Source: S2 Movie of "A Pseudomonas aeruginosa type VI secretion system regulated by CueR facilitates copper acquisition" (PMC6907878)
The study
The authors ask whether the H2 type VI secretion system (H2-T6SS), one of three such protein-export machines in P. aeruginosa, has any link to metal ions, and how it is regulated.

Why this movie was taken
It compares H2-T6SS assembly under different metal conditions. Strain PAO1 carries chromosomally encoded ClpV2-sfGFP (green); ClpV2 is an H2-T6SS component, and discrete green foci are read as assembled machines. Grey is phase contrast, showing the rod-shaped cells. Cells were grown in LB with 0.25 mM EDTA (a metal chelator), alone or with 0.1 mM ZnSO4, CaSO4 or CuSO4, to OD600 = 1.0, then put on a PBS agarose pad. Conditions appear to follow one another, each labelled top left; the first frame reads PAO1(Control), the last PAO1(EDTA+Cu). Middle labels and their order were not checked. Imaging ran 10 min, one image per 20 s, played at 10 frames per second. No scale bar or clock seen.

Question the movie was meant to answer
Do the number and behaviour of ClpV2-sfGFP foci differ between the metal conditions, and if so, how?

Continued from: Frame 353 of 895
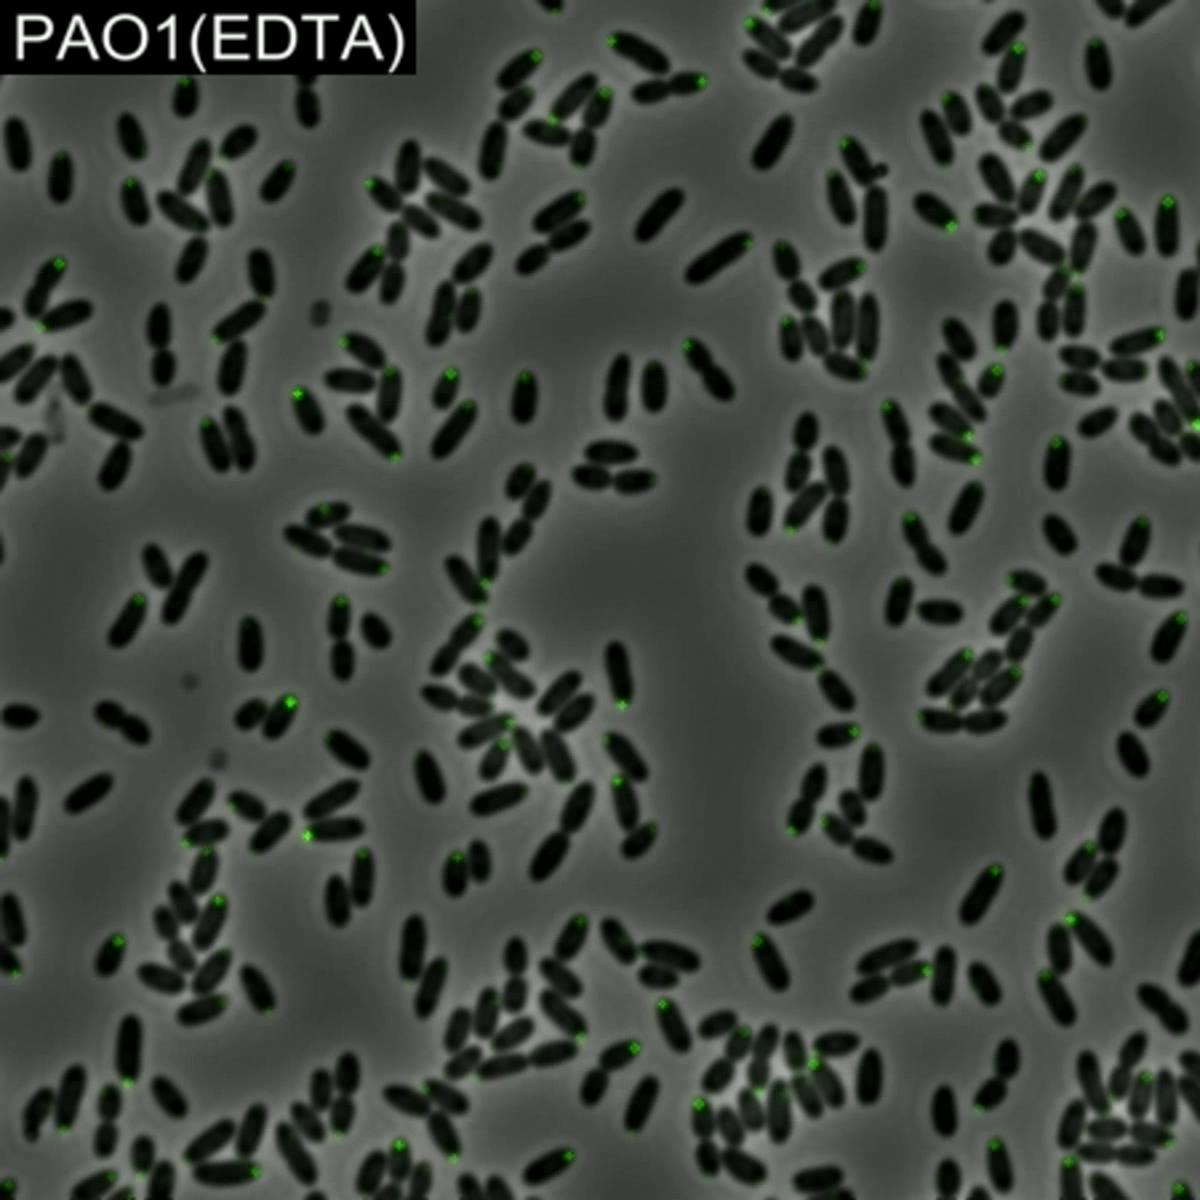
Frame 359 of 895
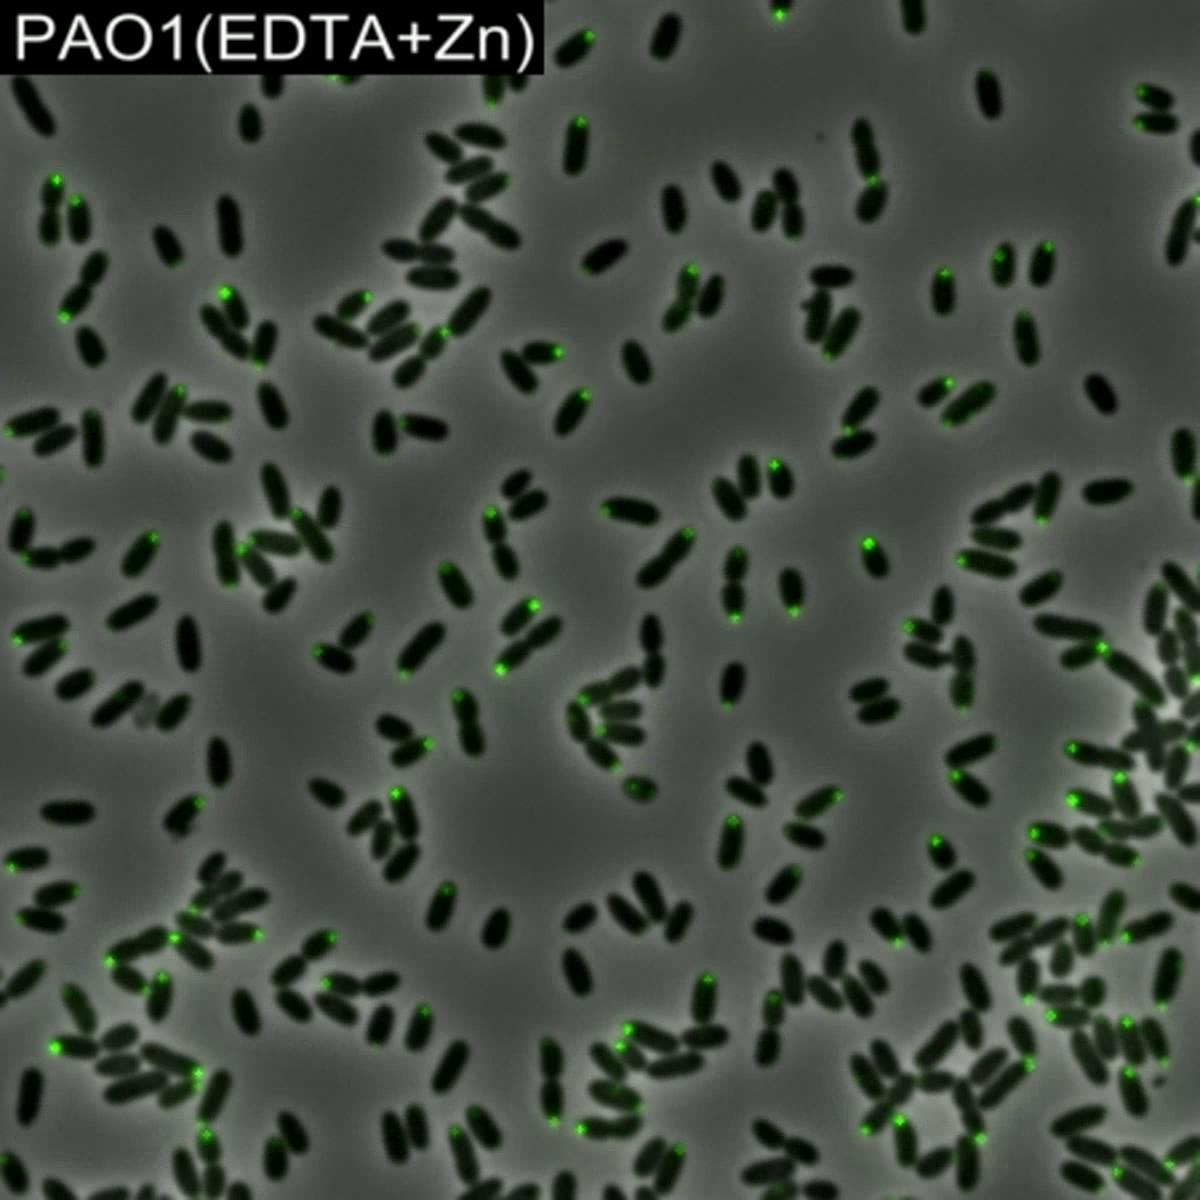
Cells grown with EDTA plus zinc still have H2 switched on: roughly half carry a ClpV2-sfGFP focus, much as in EDTA alone and unlike the control. This is a new field from a separate culture, so it shows the state reached during growth. Foci again sit mostly at one pole, in isolated and clustered rods alike, and several strong ones lie in cells with a faint diffuse glow, as if cells making more ClpV2 also build brighter foci.

Zinc therefore did not restore repression, which weakens my earlier suggestion that zinc loss switches H2 on. It is not excluded, because 0.1 mM zinc is less than the 0.25 mM EDTA, which could keep most of it bound. Iron or copper now look likelier.

The foci look brighter than in the last EDTA frame, but those cells had faded, probably by bleaching, so this is not evidence that zinc stimulates H2. One frame says nothing about turnover.

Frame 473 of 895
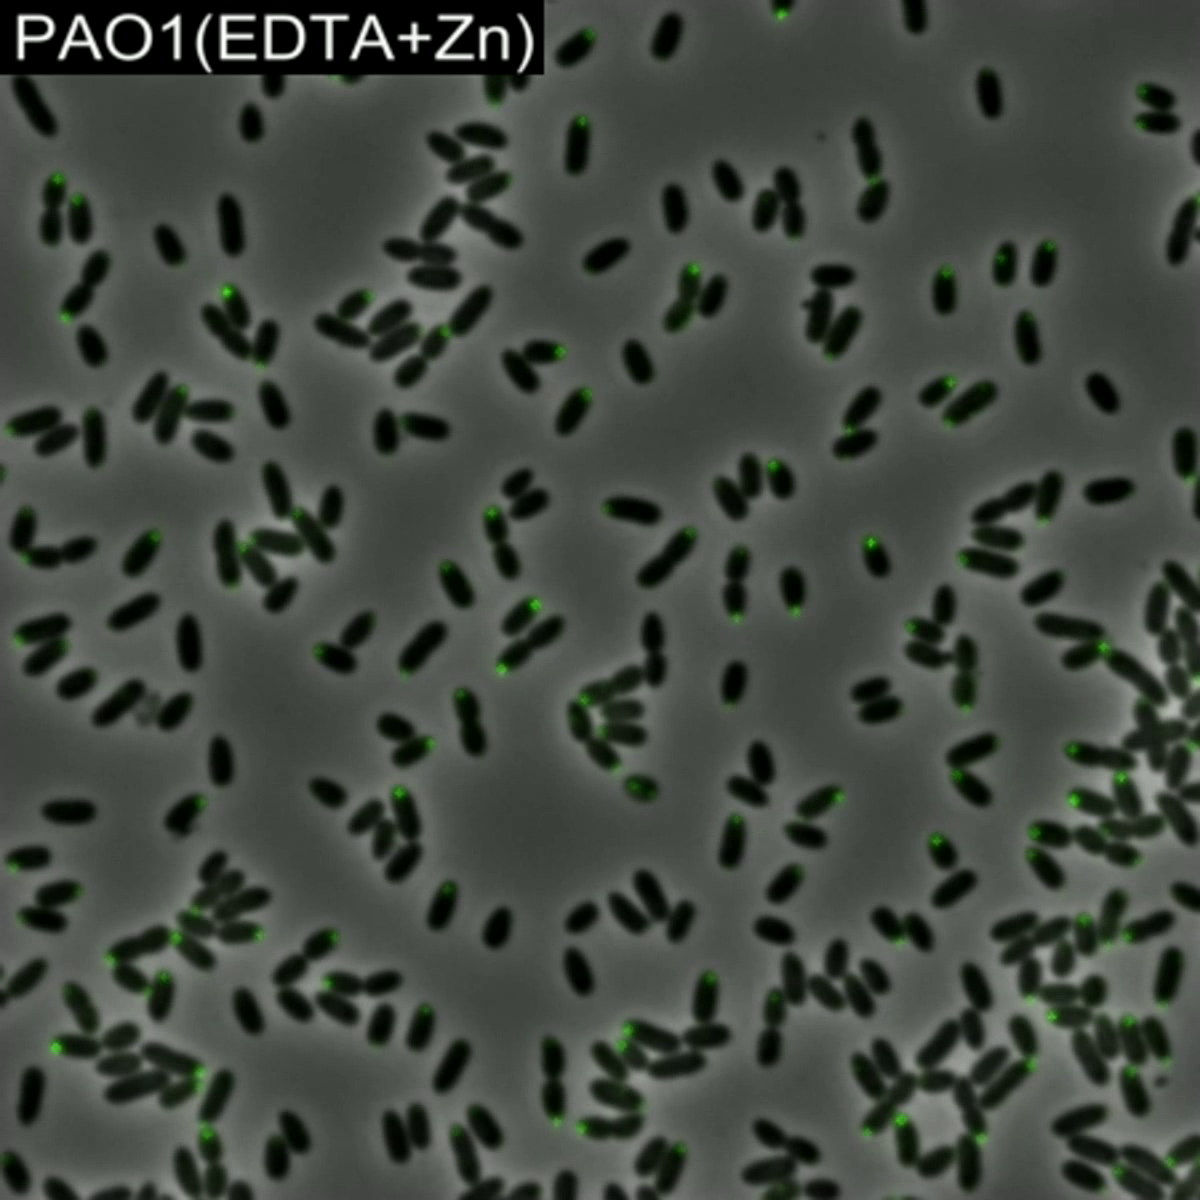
The zinc-supplemented cells hold H2 in the same long-lived state as cells in EDTA alone: foci stay at the same pole of the same rod in successive images, and rods without one gain none that I can detect over roughly six minutes. One weak focus between packed rods is the only candidate for turnover. It nearly doubles over about four minutes while its neighbours fade, then falls back, as ClpV2 gathering on a contracted sheath might, though a small tilt of those rods could do the same. At this dose zinc therefore does not visibly change how the foci behave.

ClpV2-sfGFP otherwise fades together in bright and faint cells, repeating the earlier bleaching, although a few foci, including those of one tilted-looking rod, barely dim. The general lack of recovery suggests that these non-growing rods make too little new fusion protein to replace what bleaches.

Such stable polar foci suggest one guess about why many cells have none. A focus kept at an old pole through division would pass to one daughter, leaving its sister to build its own, and most long or joined rods here do carry a single focus toward an outer pole. Uneven expression remains an equally good explanation. No rods visibly lyse.

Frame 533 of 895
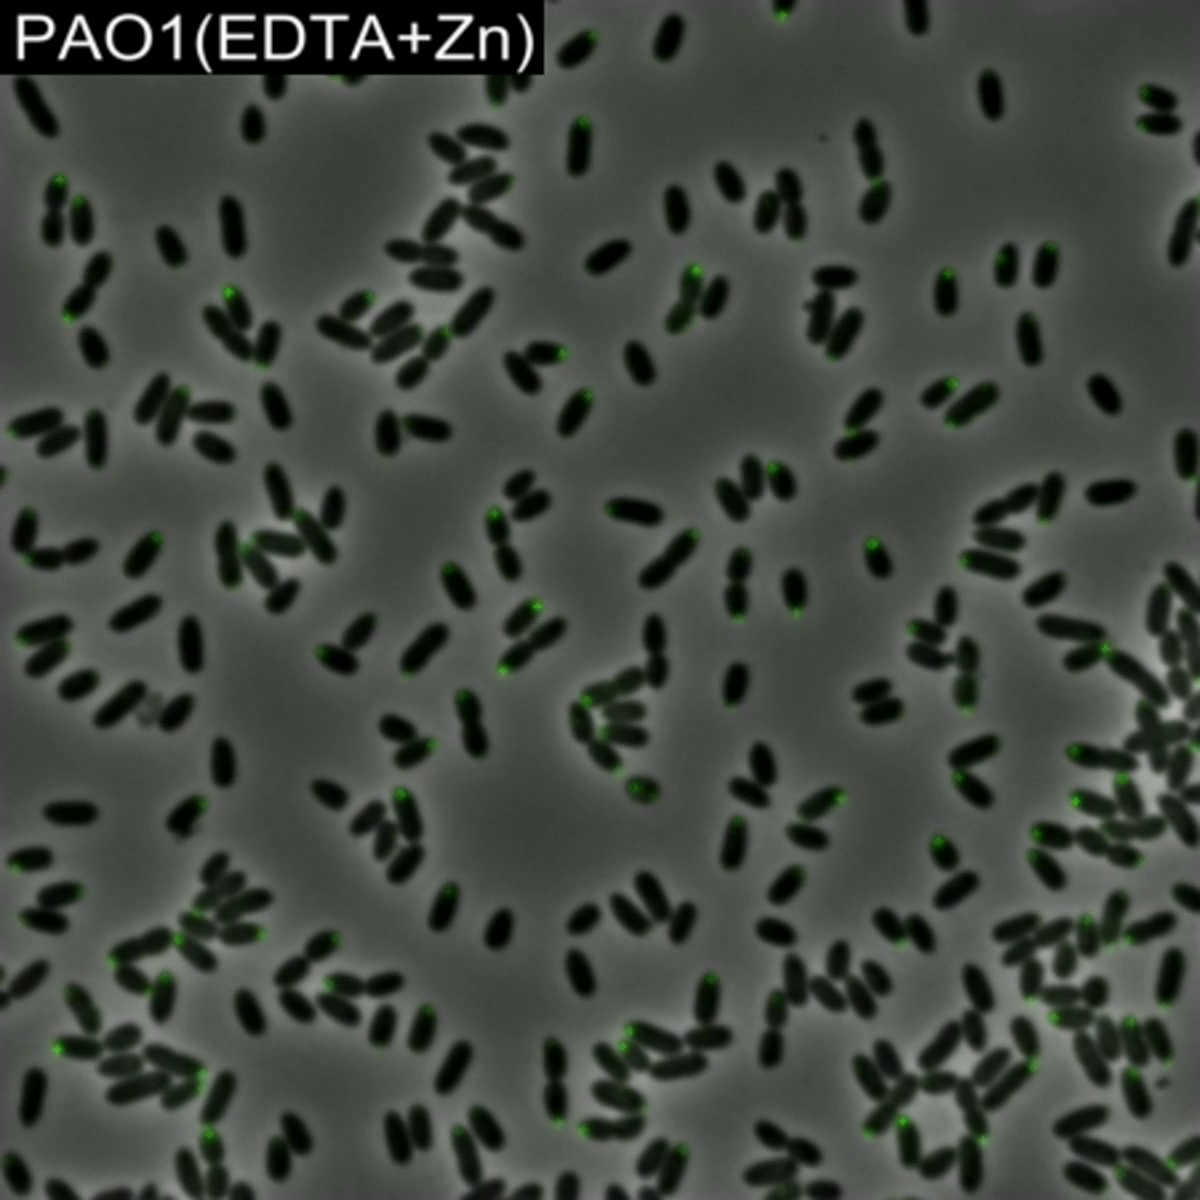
The zinc-supplemented cells keep H2 in the same state to the end of roughly ten minutes. Rods with a polar ClpV2-sfGFP focus hold it at that pole, including small isolated rods and those in the crowded cluster, and I see no convincing gain, move or abrupt loss. The signal only fades slightly further, in bright and faint cells alike, as expected from bleaching. Like the EDTA-only cells, these rods appear to carry an H2 state fixed during growth, though events between sampled frames could be missed.

Chemistry helps interpret zinc's failure to restore repression. EDTA holds zinc far more tightly than calcium or magnesium, so added zinc probably displaces some of those ions from the chelator while becoming bound itself. It cannot easily displace ferric iron or copper, which EDTA binds more tightly still. Persistent H2 activity therefore fits continued withdrawal of iron or copper, without showing which matters.

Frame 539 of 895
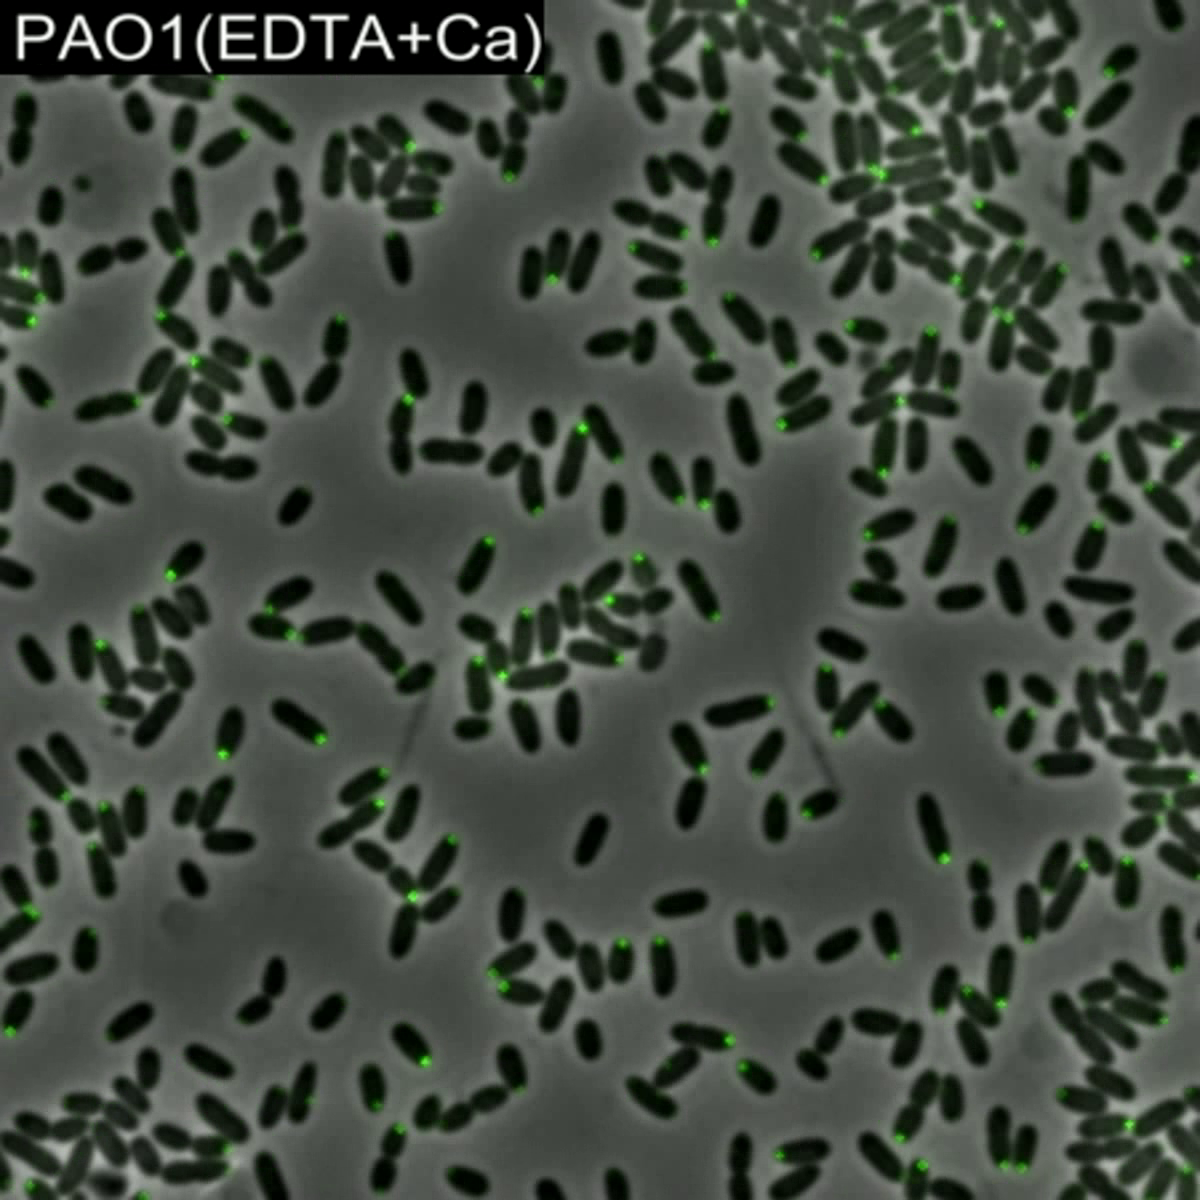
Cells grown with EDTA plus calcium also have H2 switched on: roughly half carry a ClpV2-sfGFP focus, usually at one pole, in isolated rods and crowded clusters alike. As a new field from a separate culture, it again shows a state reached during growth. The foci outshine those in the last zinc frame, but that field had bleached, so this is not evidence that calcium stimulates H2.

Calcium therefore does not restore the control's idle state. It binds EDTA much more weakly than iron, copper or zinc, so it should barely release those metals. It could partly replace the ions that bridge lipopolysaccharide in the outer membrane, so persistent H2 slightly weakens the envelope-stress alternative, though EDTA still exceeds the added calcium.

Some foci lie where two rods meet end to end, where their owner is unclear. In long or joined, dividing rods that can be read singly, however, most foci sit in the outer half, away from the septum, and most positive ones hold just one. That fits a focus kept at an old pole through division, without proving inheritance.

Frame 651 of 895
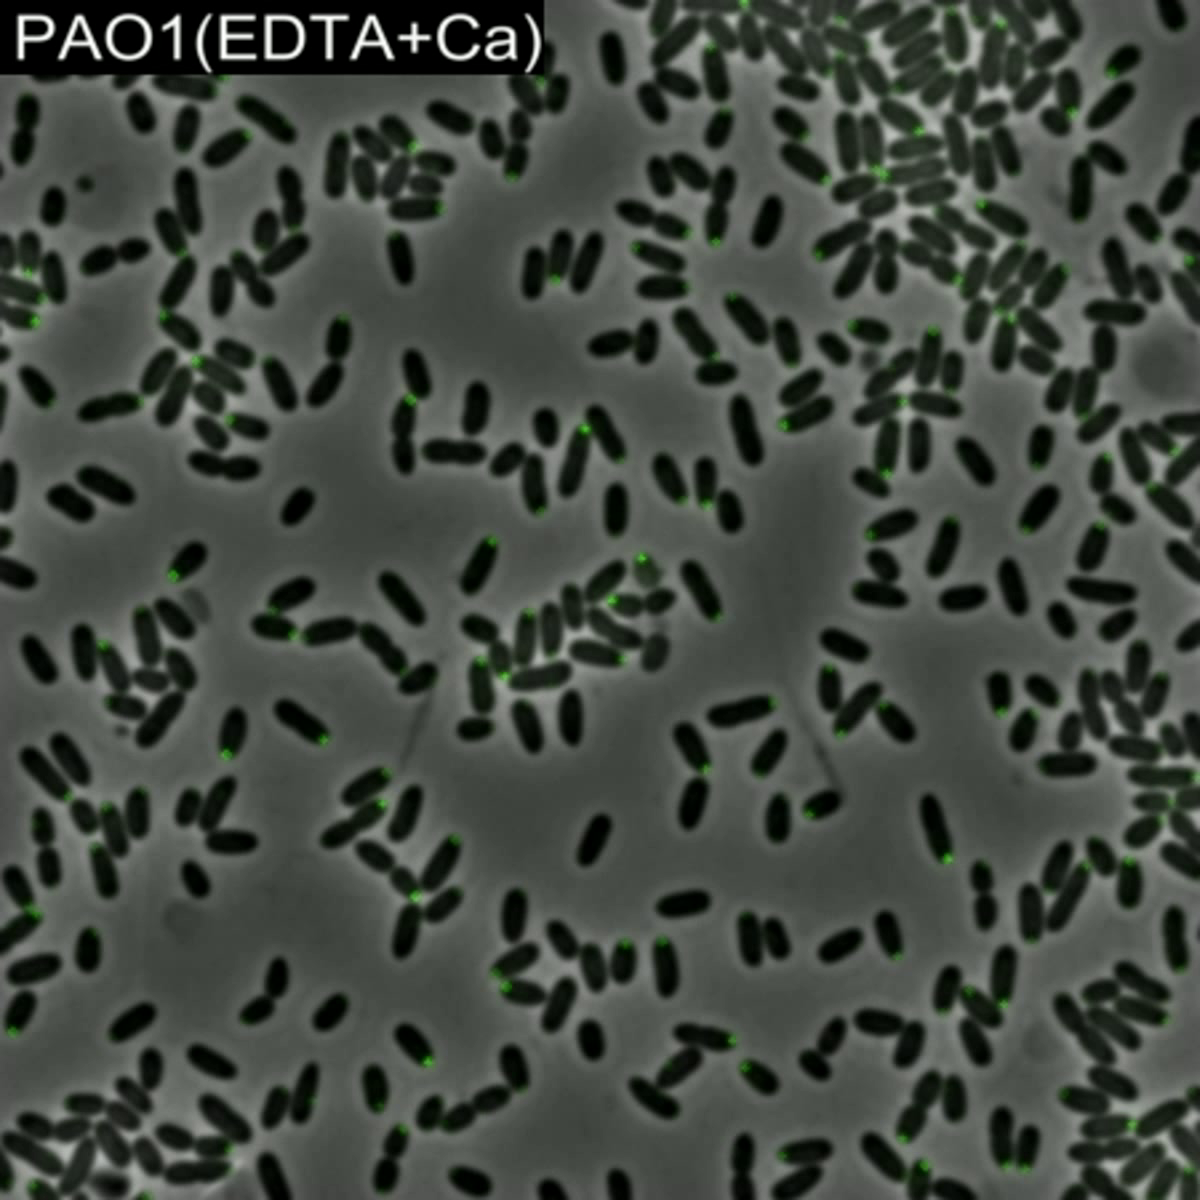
The calcium-supplemented cells hold H2 in the same long-lived state as the EDTA and EDTA-plus-zinc cells. ClpV2-sfGFP foci that I can follow stay at the same pole of the same rod for roughly six minutes, and I see no convincing new focus, move or abrupt loss. Foci and diffuse signal fade together, as in the earlier fields, so bleaching still explains the dimming better than disassembly. Adding calcium therefore alters neither how common foci are nor how stably they persist, at least between sampled frames.

One rod does appear to lyse: in a small cluster it changes from phase-dark to a pale ghost within about the first three minutes, presumably as it loses dense cytoplasm, while its neighbours stay intact. A nearby rod carries a focus, but one death cannot be pinned on H2. An envelope weakened by EDTA or spontaneous autolysis is at least as likely, since sister cells usually carry immunity proteins.

